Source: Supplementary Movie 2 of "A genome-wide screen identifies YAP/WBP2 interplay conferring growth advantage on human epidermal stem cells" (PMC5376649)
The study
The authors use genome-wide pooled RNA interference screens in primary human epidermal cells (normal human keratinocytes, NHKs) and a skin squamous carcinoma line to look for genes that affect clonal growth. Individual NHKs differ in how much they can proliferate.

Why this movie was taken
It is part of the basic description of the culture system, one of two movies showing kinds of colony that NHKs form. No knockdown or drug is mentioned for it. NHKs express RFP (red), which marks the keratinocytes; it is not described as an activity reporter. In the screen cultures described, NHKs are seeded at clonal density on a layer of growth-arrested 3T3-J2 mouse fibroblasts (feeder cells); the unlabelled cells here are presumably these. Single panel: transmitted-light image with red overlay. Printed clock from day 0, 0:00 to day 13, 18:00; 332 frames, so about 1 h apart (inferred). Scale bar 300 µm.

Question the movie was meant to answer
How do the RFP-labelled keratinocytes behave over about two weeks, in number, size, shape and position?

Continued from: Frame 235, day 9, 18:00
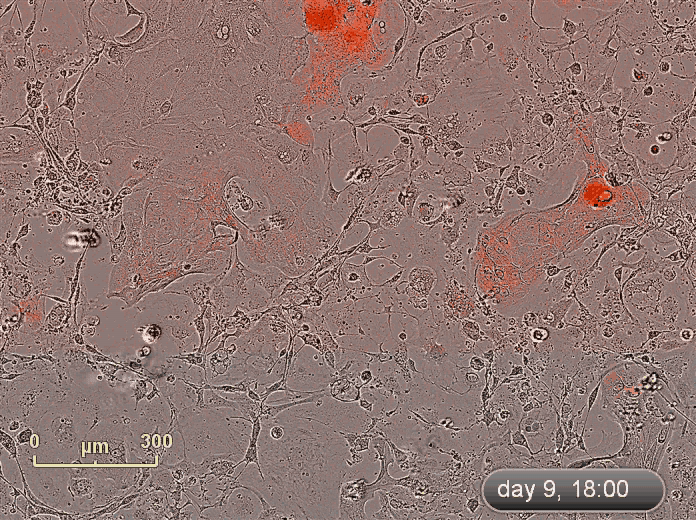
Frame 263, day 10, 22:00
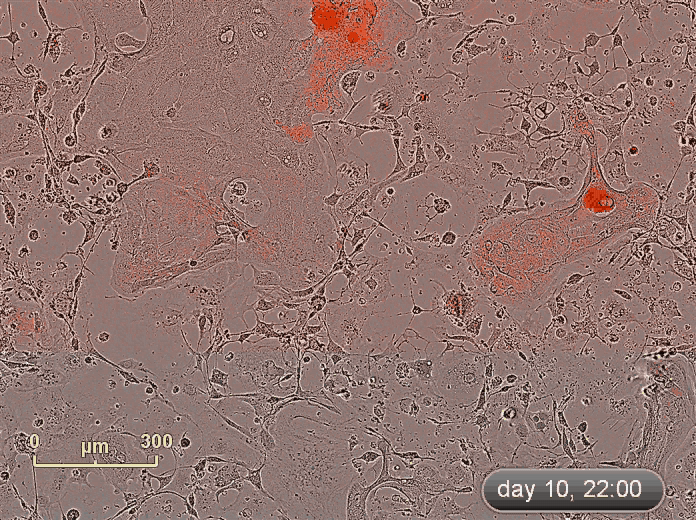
The keratinocyte sheets are remodelling under tension without visible growth. From the compact colony's core, which stays anchored, the stalk narrows progressively to a thin taper with a still-attached tip, probably through sustained actomyosin pulling. RFP in the blunt lobe becomes more even while its outline barely changes, suggesting flattening and redistribution within it. Several nuclei become distinct there again, so the earlier poor visibility did not mean cell loss.

The smooth-area sheet holds its arch through 17:00. By 22:00 its corner is blunter and a thin margin extends beyond the dark cord, giving a straighter edge. Tension has probably eased there, allowing lamellae to advance. The small opening inside the sheet is no longer clear, and dark, branched cells occupy its place.

The field-edge colony's outlying cell flattens into an irregular wedge without rejoining the strip. The suspected shed RFP-positive cell condenses into a dark, granular body, consistent with dying. Feeders continue to thin out into small, angular cells.

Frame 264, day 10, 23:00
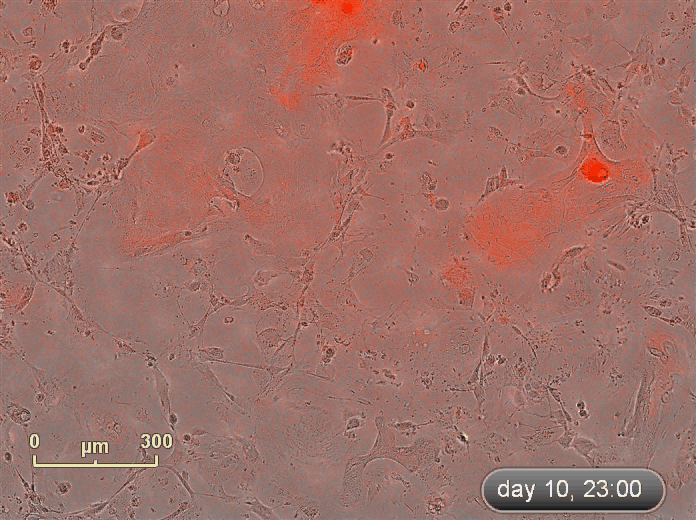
The keratinocyte sheets keep their arrangement through a disturbance of the dish. Everything shifts together by about 70 µm and the whole image softens, so the dish was probably moved, perhaps for a medium change, and this is not migration. The bright core, stalk, blunt lobe and drawn-out corner of the smooth-area sheet keep their relative positions, as expected if matrix adhesions and cell-cell junctions hold them.

Many round bodies and small, angular, presumed feeders around the stalk are no longer distinct. Failing feeders with few adhesions would come away first, but with contrast this soft, neither their loss nor their survival can be judged.

RFP brightens in sheets and background alike, so the signal or display changed rather than expression. The same blur could make the field-edge strip seem to reach the outlying wedge and the suspected shed cell look paler and flatter, so neither change can be trusted. Near the distant refractile cluster, RFP remains over elongated shapes that look attached, which weakly favours another keratinocyte over debris.

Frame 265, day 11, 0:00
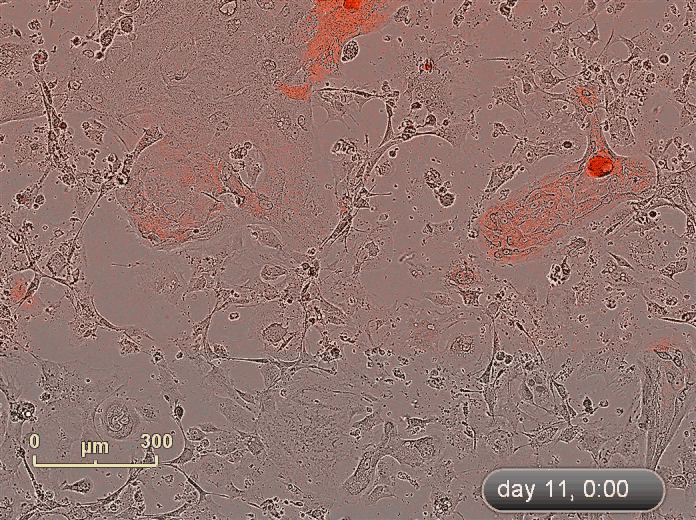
The smooth-area keratinocyte sheet has released its drawn-out corner, and its border has recoiled by roughly 50 µm into a rounded, folded margin with denser RFP. Adhesions at the tip probably gave way under actomyosin tension, perhaps weakened by the recent disturbance. The cells stay joined as they pull back, so matrix attachment failed before their junctions did.

With focus largely restored, many angular feeders and round bodies are visible around the stalk, so the disturbance did not clear the supporting layer. RFP falls back in sheets and background together, so expression need not have changed.

The compact colony keeps its bright core, stalk and lobe. About a dozen well-separated nuclei with prominent nucleoli now show in the lobe, and none looks mitotic. Large, flat cells that are no longer dividing would fit, though early differentiation remains a guess. The suspected shed cell is spread and apparently nucleated, which weakens my reading that it was dying.

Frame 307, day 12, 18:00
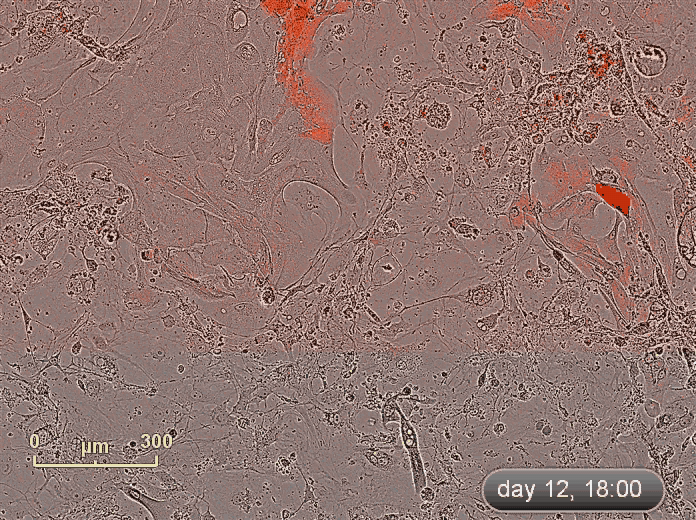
The compact keratinocyte colony contracts, then opens into a thin network. Its blunt lobe pulls in by roughly 90 to 100 µm by 7:00 and further by 14:00, bringing nuclei closer together. That suggests lost adhesion at the tip under actomyosin tension, with little sign of mass death. A clear opening then appears by 21:00 and reaches about 140 µm by 4:00 on day 12. Junctions have probably parted while matrix contacts stretch the remaining cells into RFP-positive arms, which later fade as they thin or lose cells. No mitosis is visible.

The large bright cell at the core stretches from about 65 µm to an angular body some 120 µm long, then shortens slightly to about 100 µm. It keeps its place beside the opening, probably anchoring the arms.

The field-edge strip takes in its outlying cell. Allowing for the field sliding back by about 80 µm, it reaches some 150 µm further by about 4:00 on day 12, then draws back to end roughly 60 µm ahead, so extension and contraction alternate. The smooth-area sheet becomes broad and faint. New RFP patches enter at the upper edge, while granular RFP among gathering debris may mark dead keratinocytes.

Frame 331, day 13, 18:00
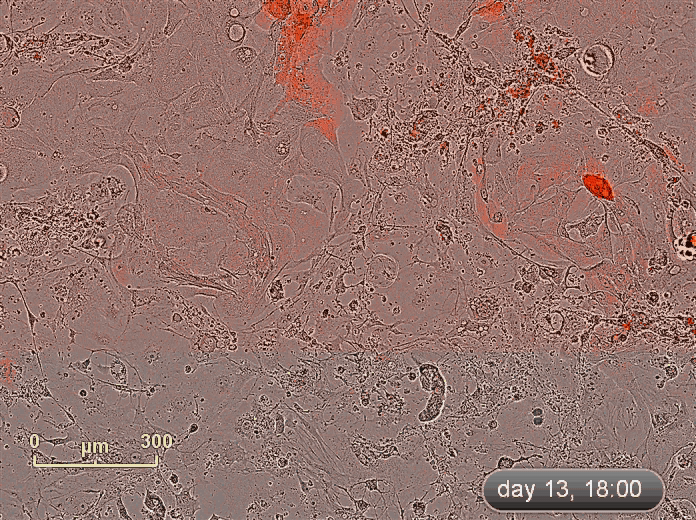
The compact keratinocyte colony partly reconsolidates around its bright cell, so the breakup I described at day 12 was not simply progressive. An RFP-positive cell or small group outside its pointed corner at 22:00 rejoins the margin by about 10:00 on day 13, then stretches along it. The corner becomes a smooth, bowed border, probably as renewed junctions share contractile tension around the edge. The opening stays wide until 10:00, then shrinks to an irregular granular patch; neighbours may be closing it, or a thin cell inside it may be contracting. The bright cell, followed since day 3 without a visible division, shortens to a smooth oval about 80 µm long.

The field-edge strip mostly holds, its tip tapering. A feeder-and-debris clump drifts over 100 µm toward it, trailing a straight cord, while a vacuolated RFP-positive round body at the field edge is probably dying.

The movie ends with a few broad, weakly labelled sheets and no visible mitosis. Early multiplication followed by enlargement and remodelling suggests limited growth potential, although differentiation remains untested and failing feeders may have contributed.

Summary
Human keratinocytes attach among feeders that presumably supply matrix and growth factors. They crawl as single cells, then form sheets that behave as though adhesions and actomyosin tension balance each other. The first RFP-positive cell spreads by 8:00 on day 0 and crawls without a fixed direction. It contracts early on day 2 and loses its RFP by 10:00, leaving a dark remnant, without a clear division. Dimmer keratinocytes build the visible colonies instead, and a few divisions are caught between 0:00 on day 2 and 11:00 on day 4. By 23:00 on day 3 a compact colony holds about 25 to 30 cells. Its area nearly doubles by 17:00 on day 5, while nuclei reach only about 35 to 40, so enlargement overtakes division. From day 7 the sheets become angular and concave-edged, and feeders increasingly vacuolate and thin out. A sheet corner releases around 0:00 on day 11. The compact colony opens into a network by day 12, then partly reconsolidates by day 13. This suggests limited growth potential, probably with early differentiation, but no marker tests that.

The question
Partly answered. Keratinocyte number rises by day 3, slows by day 5, and shows no clear later increase. Cells change from small and packed to broad and flat, and rounded colonies become angular, tapered sheets (day 7, 7:00; day 9, 18:00; day 13, 18:00). Single keratinocytes wander tens to hundreds of micrometres, while sheets mainly shift their margins. In the companion movie of a typical stem cell colony, labelled cells cover nearly half the field by day 7, against about 15% here. Exact numbers and lineages remain unclear: RFP is weak in many cells, varies with the display, and hides borders, and colonies cross the field edge. Hourly frames catch few mitoses, so their absence later is supported mainly by nuclear counts.

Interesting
1. Bright keratinocytes did not visibly divide, while dim ones produced the colonies. One large bright cell joined the compact colony on day 3 and stayed single to the end. Stable RFP may accumulate in non-dividing cells, or strong expression may impair growth. Low confidence, as few cells were followed. Test: sort bright and dim cells, clone each, and track nuclei.

2. The smooth-area sheet kept a concave edge from day 7, then recoiled about 50 µm as its corner released on day 11, an hour after the dish was disturbed, with its cells still joined. An actomyosin cable between matrix anchors could explain this. Moderately confident in tension, less in a cable. Test: image actin and paxillin, cut the edge by laser, or inhibit myosin.

3. Growth slowed by day 5, before feeder deterioration became widespread around day 8, although some feeders looked stressed from day 1. The companion colony kept expanding after day 5. The limit may therefore lie within the keratinocytes, as in paraclones, which manage at most about 15 doublings (PMC3628097), with feeder failure affecting later cohesion. Low confidence. Test: renew feeders on day 4, then measure EdU incorporation and involucrin.

